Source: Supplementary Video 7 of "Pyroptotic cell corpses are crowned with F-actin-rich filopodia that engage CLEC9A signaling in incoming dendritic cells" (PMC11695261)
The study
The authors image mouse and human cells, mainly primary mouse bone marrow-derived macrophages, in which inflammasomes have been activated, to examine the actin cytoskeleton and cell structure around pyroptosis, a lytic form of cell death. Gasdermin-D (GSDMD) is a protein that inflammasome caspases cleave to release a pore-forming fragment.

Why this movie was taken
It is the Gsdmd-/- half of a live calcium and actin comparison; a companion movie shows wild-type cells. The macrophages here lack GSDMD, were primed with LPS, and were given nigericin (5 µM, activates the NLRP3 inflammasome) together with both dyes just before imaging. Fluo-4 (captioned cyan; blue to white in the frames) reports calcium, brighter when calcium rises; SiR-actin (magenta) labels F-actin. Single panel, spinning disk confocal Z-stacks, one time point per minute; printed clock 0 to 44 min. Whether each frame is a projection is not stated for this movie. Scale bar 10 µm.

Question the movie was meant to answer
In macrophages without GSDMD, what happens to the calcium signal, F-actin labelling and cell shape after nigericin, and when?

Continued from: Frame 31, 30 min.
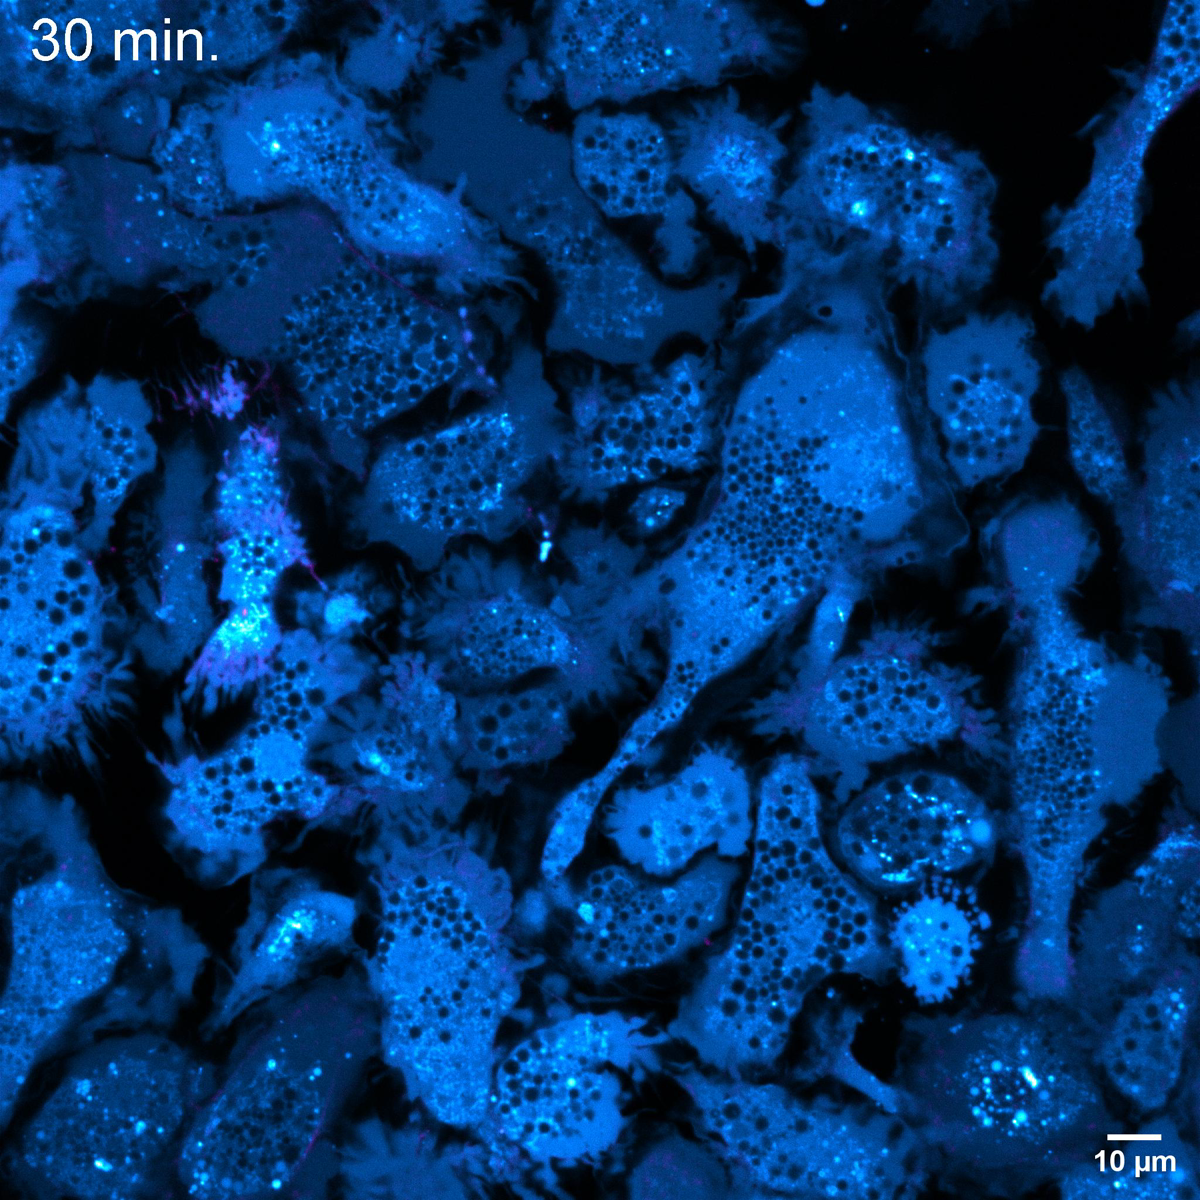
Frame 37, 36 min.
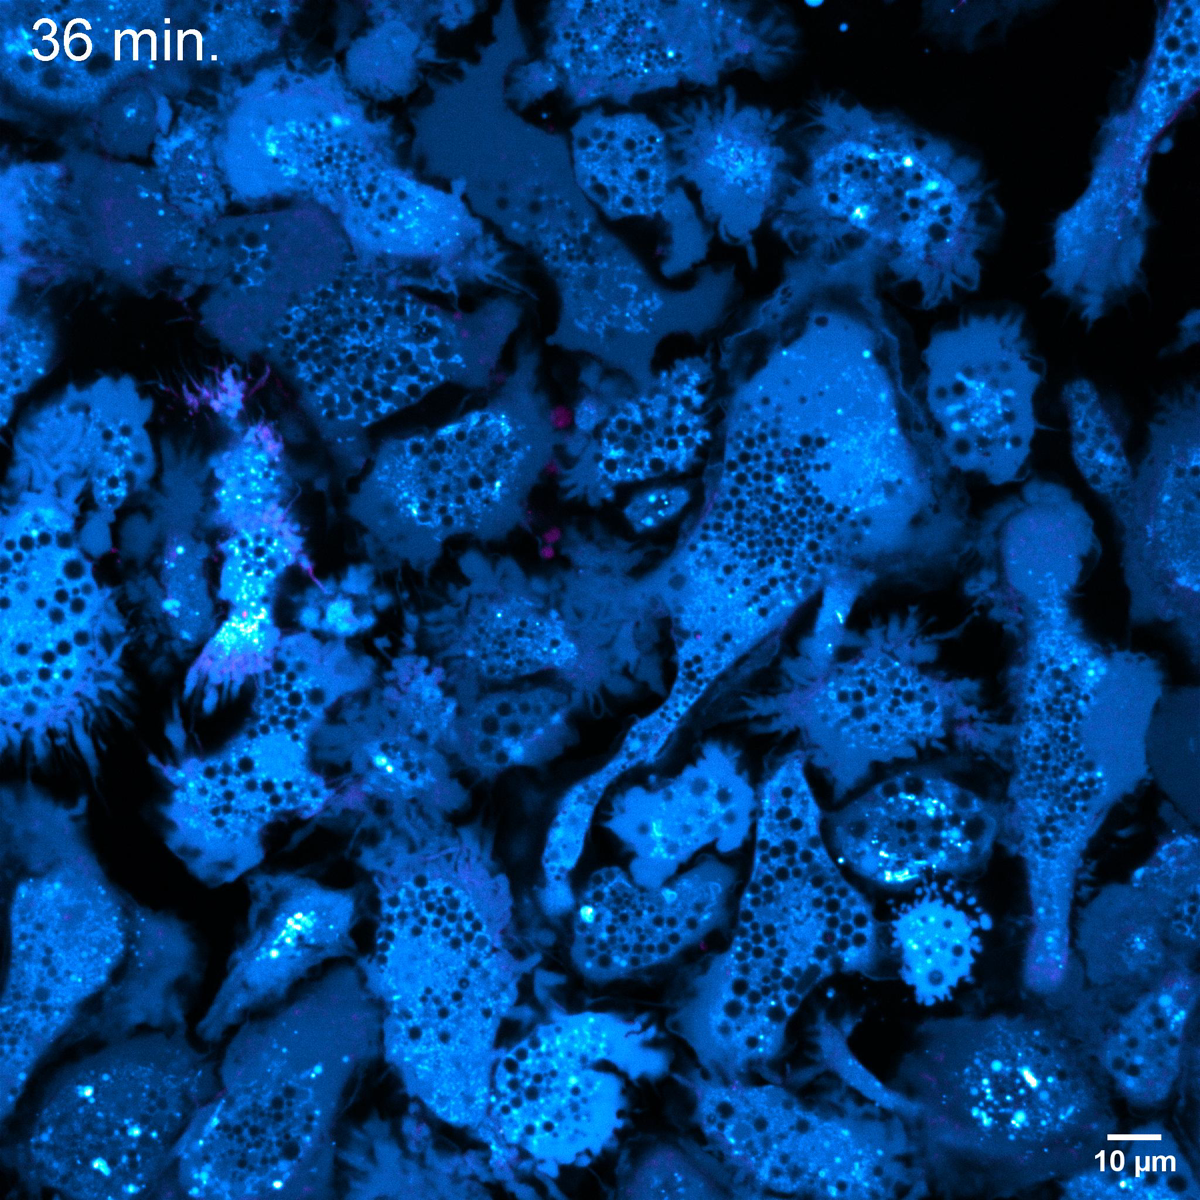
Thirty-six minutes after nigericin, the macrophages still hold Fluo-4, so their membranes appear to be holding without GSDMD, yet calcium is not quiet in every cell. A pale cell near the lower edge brightens by half within the last minute, throughout its vacuolated body and its smooth arm, while its neighbours hardly change; this is a cell-wide calcium pulse. The pulsing vacuolated cell beside it rises again at 31 and 34 min, and the large vacuolated cell at the left edge steps up at 32 min and again at 36 min. The cell edge is also active. The vacuolated cell above the large tailed cell turns a mostly smooth rim into spikes over several minutes, probably by partial retraction that leaves adhesive fibres behind. The tailed cell keeps its wrinkled skirt, but its lower flank spreads softly outward from about 34 min, though focus may contribute.

Loss of integrity may be confined to fragments: a Fluo-4-bright speck between cells loses most of that signal between 30 and 31 min, while SiR-labelled material stays at the same spot and rounds into two bodies. It is probably a shed piece of cell that leaked its dye but kept actin. A small body beside the slender vacuolated cell becomes lobed, perhaps blebbing, yet stays bright. SiR-actin elsewhere remains too sparse to judge cortical F-actin.

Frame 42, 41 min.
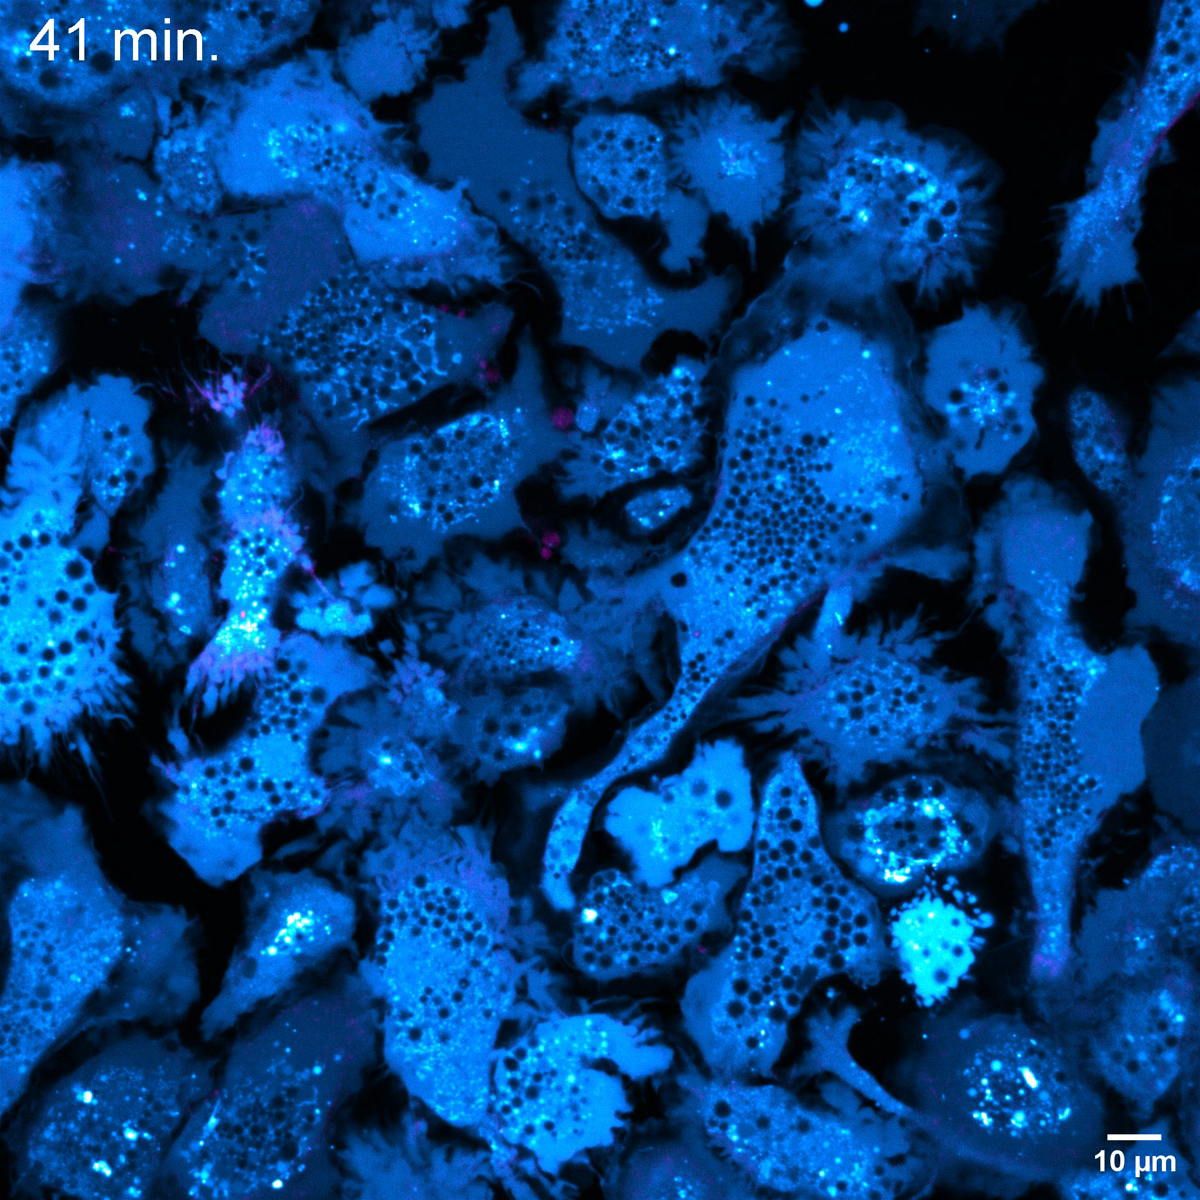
Single macrophages keep raising calcium for a minute or more, while most of the field stays even. The pale cell that pulsed at 36 min is back to its earlier level by 37 min, and its pale neighbour then pulses across its whole visible area at 38 min and recovers over the next two minutes, so pumps in these cells still clear calcium. The small, rounded cell fringed with vesicles or blebs behaves differently: its Fluo-4 steps up at 38 min, partly falls back, and climbs again to a new high at 41 min. It keeps its dye, so it has not overtly lysed. Rounding could concentrate dye, but the cell does not shrink, so rising calcium is more likely. With GSDMD absent, this may reflect ion stress or a slower death route; caspase-1 can trigger apoptosis in GSDMD-deficient macrophages in other work (PMC6505044), but nothing here identifies the pathway. A compact lobed cell nearby and the large vacuolated cell at the left edge also brighten by nearly a fifth between 40 and 41 min.

Elsewhere the large tailed cell keeps reshaping its wrinkled skirt and pushes out a small tongue at its lower flank, supporting active protrusion. A narrow gap opens between two vacuolated neighbours, probably as an edge retracts. SiR-actin stays sparse.

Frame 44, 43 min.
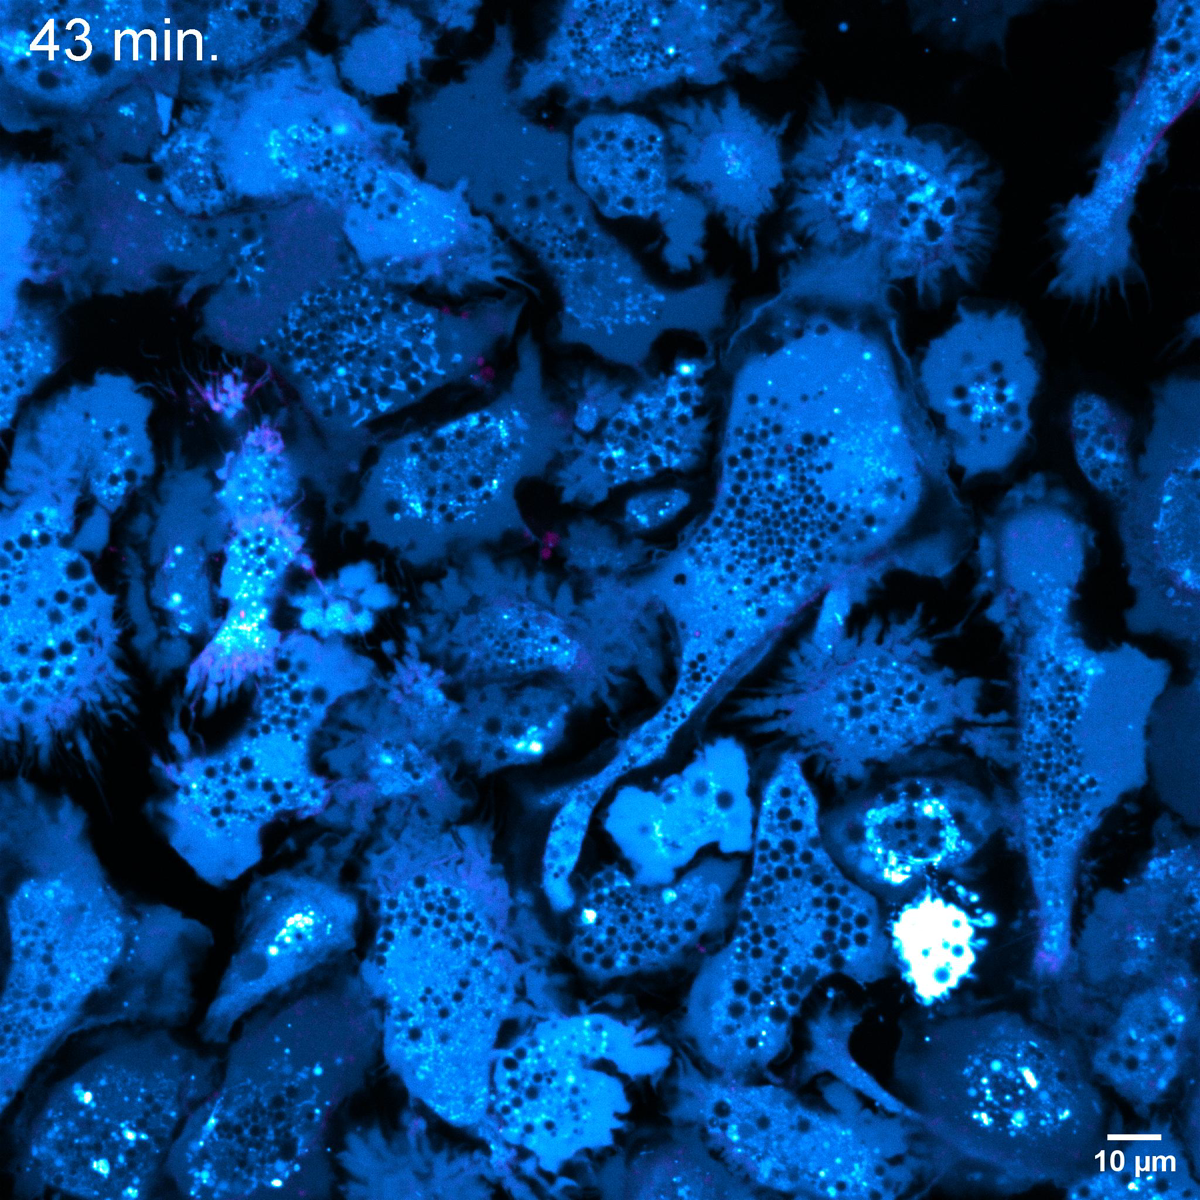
The small, rounded macrophage fringed with vesicles or blebs is now losing control of its calcium. Its Fluo-4 signal at least doubles, from bright at 41 min to saturating at 43 min, while most cells end the interval no brighter than they began. The cell keeps its dye, compact outline and dark vacuoles, so the plasma membrane has not overtly ruptured. Calcium entry or release from stores now probably outpaces its pumps; without GSDMD, another leak or death route could be responsible, but these dyes cannot identify it.

The field's Fluo-4 signal doubles at 42 min by nearly the same factor in dim and bright cells and recovers by 43 min, so this is an acquisition change and not a synchronous calcium wave. The two cells that rose at 41 min now part ways: the large vacuolated cell at the left edge is back to its 39 min level, so its rise was a short pulse, whereas the compact lobed cell keeps its higher level, so its calcium is probably still raised. The small body beside the slender vacuolated cell stays split into rounded, dye-filled lobes, consistent with blebbing or fragmentation. Sparse SiR-actin shows no general F-actin change.

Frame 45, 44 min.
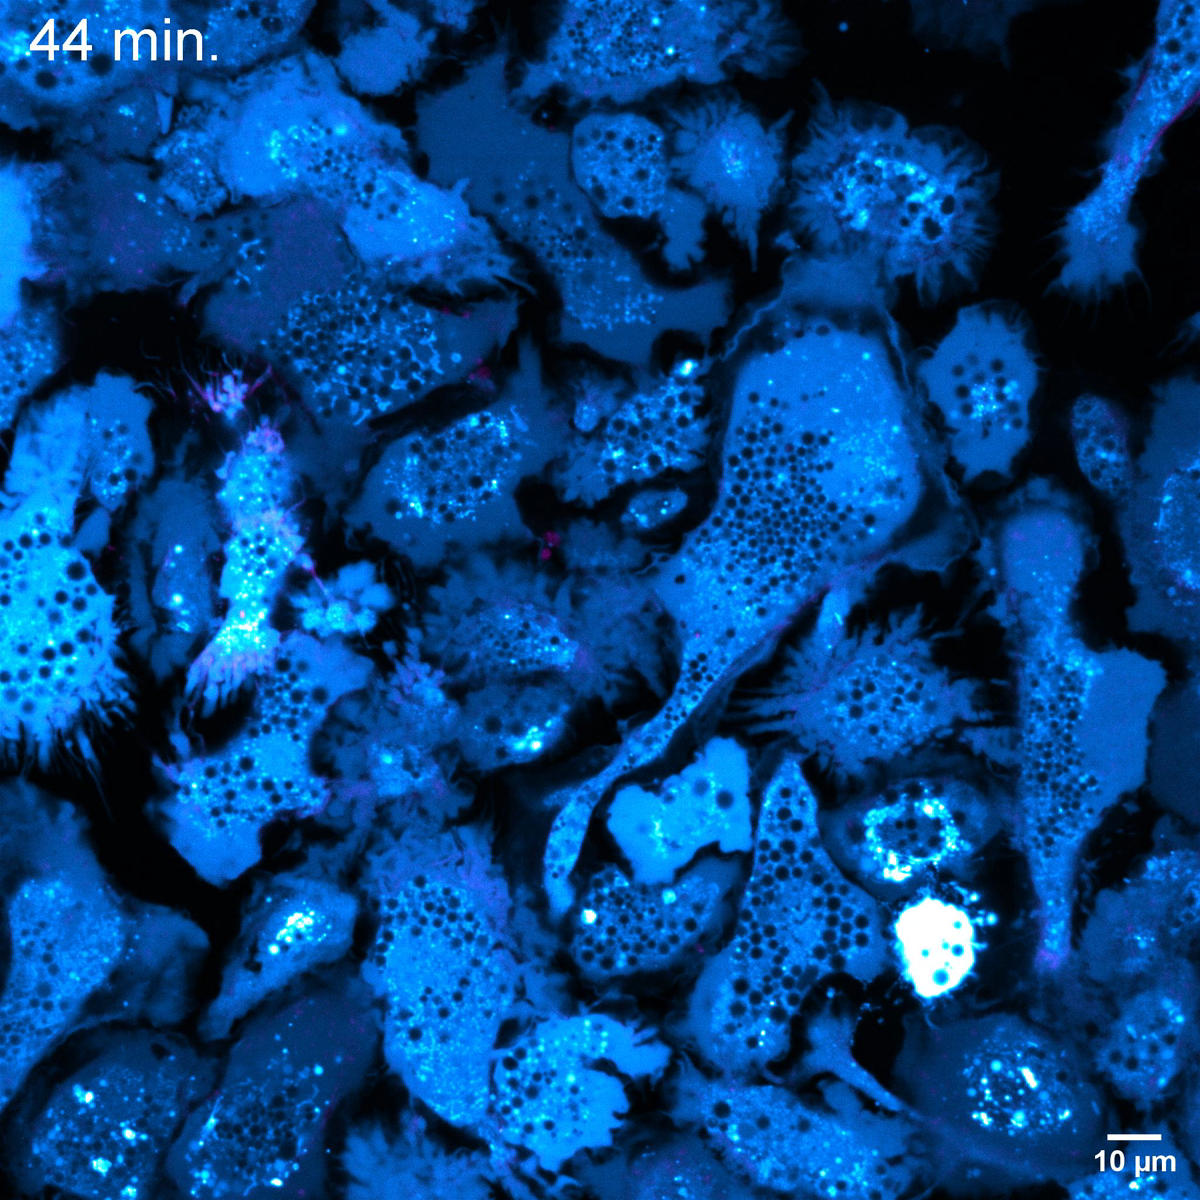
The large vacuolated macrophage at the left edge undergoes a rapid, cell-wide calcium rise. Its Fluo-4 brightens by over a third within one minute, through both the vacuolated body and the smooth arm, making that arm stand out from the adjoining cell, which changes little. The slender vacuolated cell and two cells at the field's edges also brighten, by about 15–20%, while most others stay within a few percent. Dye loading or a field-wide fluctuation should not pick out single cells, and the left cell's outline, spikes and vacuoles hardly move. Since it also brightened at 32, 36 and 41 min and dimmed in between, its calcium is probably rising in repeated pulses, through store release or entry across the membrane, with pumps recovering between them.

The small rounded macrophage remains saturated, so any further rise is hidden, but it still holds its dye. At the end, calcium disturbance is confined to individual cells, and most macrophages stay intact without GSDMD. The 44 min shown cannot rule out later lysis, which GSDMD loss only delays after NLRP3 activation in other work (PMC7190276). SiR-actin remains too sparse to tell whether cortical F-actin is preserved.

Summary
Nigericin, known to drain cell potassium, activates NLRP3 and caspase-1, but these LPS-primed macrophages lack the GSDMD pore that would normally admit calcium and lead to lysis. Fluo-4 climbs across the field from 0 to 44 min, slowing late but never collapsing, probably mostly dye loading. On top of this, individual cells show brief calcium rises: a slender smooth cell near 1 min, a vacuolated cell near the lower edge repeatedly (15, 17, 20, 25, 31, 34 min), two pale neighbours in turn (36, 38 min), and the large vacuolated cell at the left edge (32, 36, 41, 44 min). Dye-excluding vacuoles are present from 0 min and persist, probably as ion-swollen endosomes or macropinosomes. From about 20 min the cells remodel their margins: some extend thin sheets, others turn smooth rims into spikes, so their motile machinery probably still works. A compact lobed cell brightens at 41 min and stays brighter; a small rounded cell steps up from 38 min and saturates by 43 min without visibly losing dye.

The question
Calcium: after nigericin there is a shared, gradual Fluo-4 climb and scattered, mostly one-minute, single-cell pulses, but no synchronous surge; the doubling at 42 min is an acquisition change. Only the small rounded cell ends in a large, sustained rise. Shape: the macrophages stay vacuolated and remodel their edges, and no whole cell visibly ruptures or empties by 44 min; only a small fragment loses its dye (30–31 min). F-actin: SiR-actin is absent at 0 min, then gradually marks the slender vacuolated cell's fringes and scattered strands, edges and debris; cortical preservation or loss cannot be judged. In the wild-type companion movie, by contrast, cells brighten strongly one after another and then empty, from about 9 min on, so that roughly two-fifths of the cell area is dark by 44 min, and SiR-actin labels the emptied cells strongly. So strong SiR-actin labelling there goes with loss of membrane integrity, and its weakness here probably reflects poor probe access to intact cells, not missing F-actin. With one field per genotype and no untreated control, the comparison supports, but cannot prove, that GSDMD drives the terminal surge and lysis.

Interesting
1. The tailed cell and several others confine vacuoles to one zone, leaving smooth, vacuole-free cytoplasm (30–44 min). This could reflect cytoskeletal sorting of endosomes away from lamellae, or simply sheets too thin to hold them. The pattern is clear, the cause uncertain. Test with dextran uptake, Rab5/LAMP1 markers and nocodazole.

2. Fluo-4-bright puncta build up among the vacuoles, ringing them in one cell near the small rounded cell (30–44 min), while a neighbour of the slender vacuolated cell shows bright tubules between vacuoles (41 min). These could be calcium-rich or dye-trapping organelles; I favour trapping, with low confidence. Test with organelle-targeted calcium sensors, a calcium-insensitive dye and mitochondrial or lysosomal markers.

3. A Fluo-4-bright fragment between intact cells loses its dye between 30 and 31 min and leaves two rounded, SiR-labelled bodies at the same spot; similar bodies lie nearby at 36–41 min. It may be shed cytoplasm whose membrane failed, a small-scale echo of the dye loss with actin labelling seen in whole wild-type cells; confidence is moderate for this fragment and low for the others, which may be probe aggregates. Test with LifeAct-expressing macrophages, a membrane dye and annexin V.

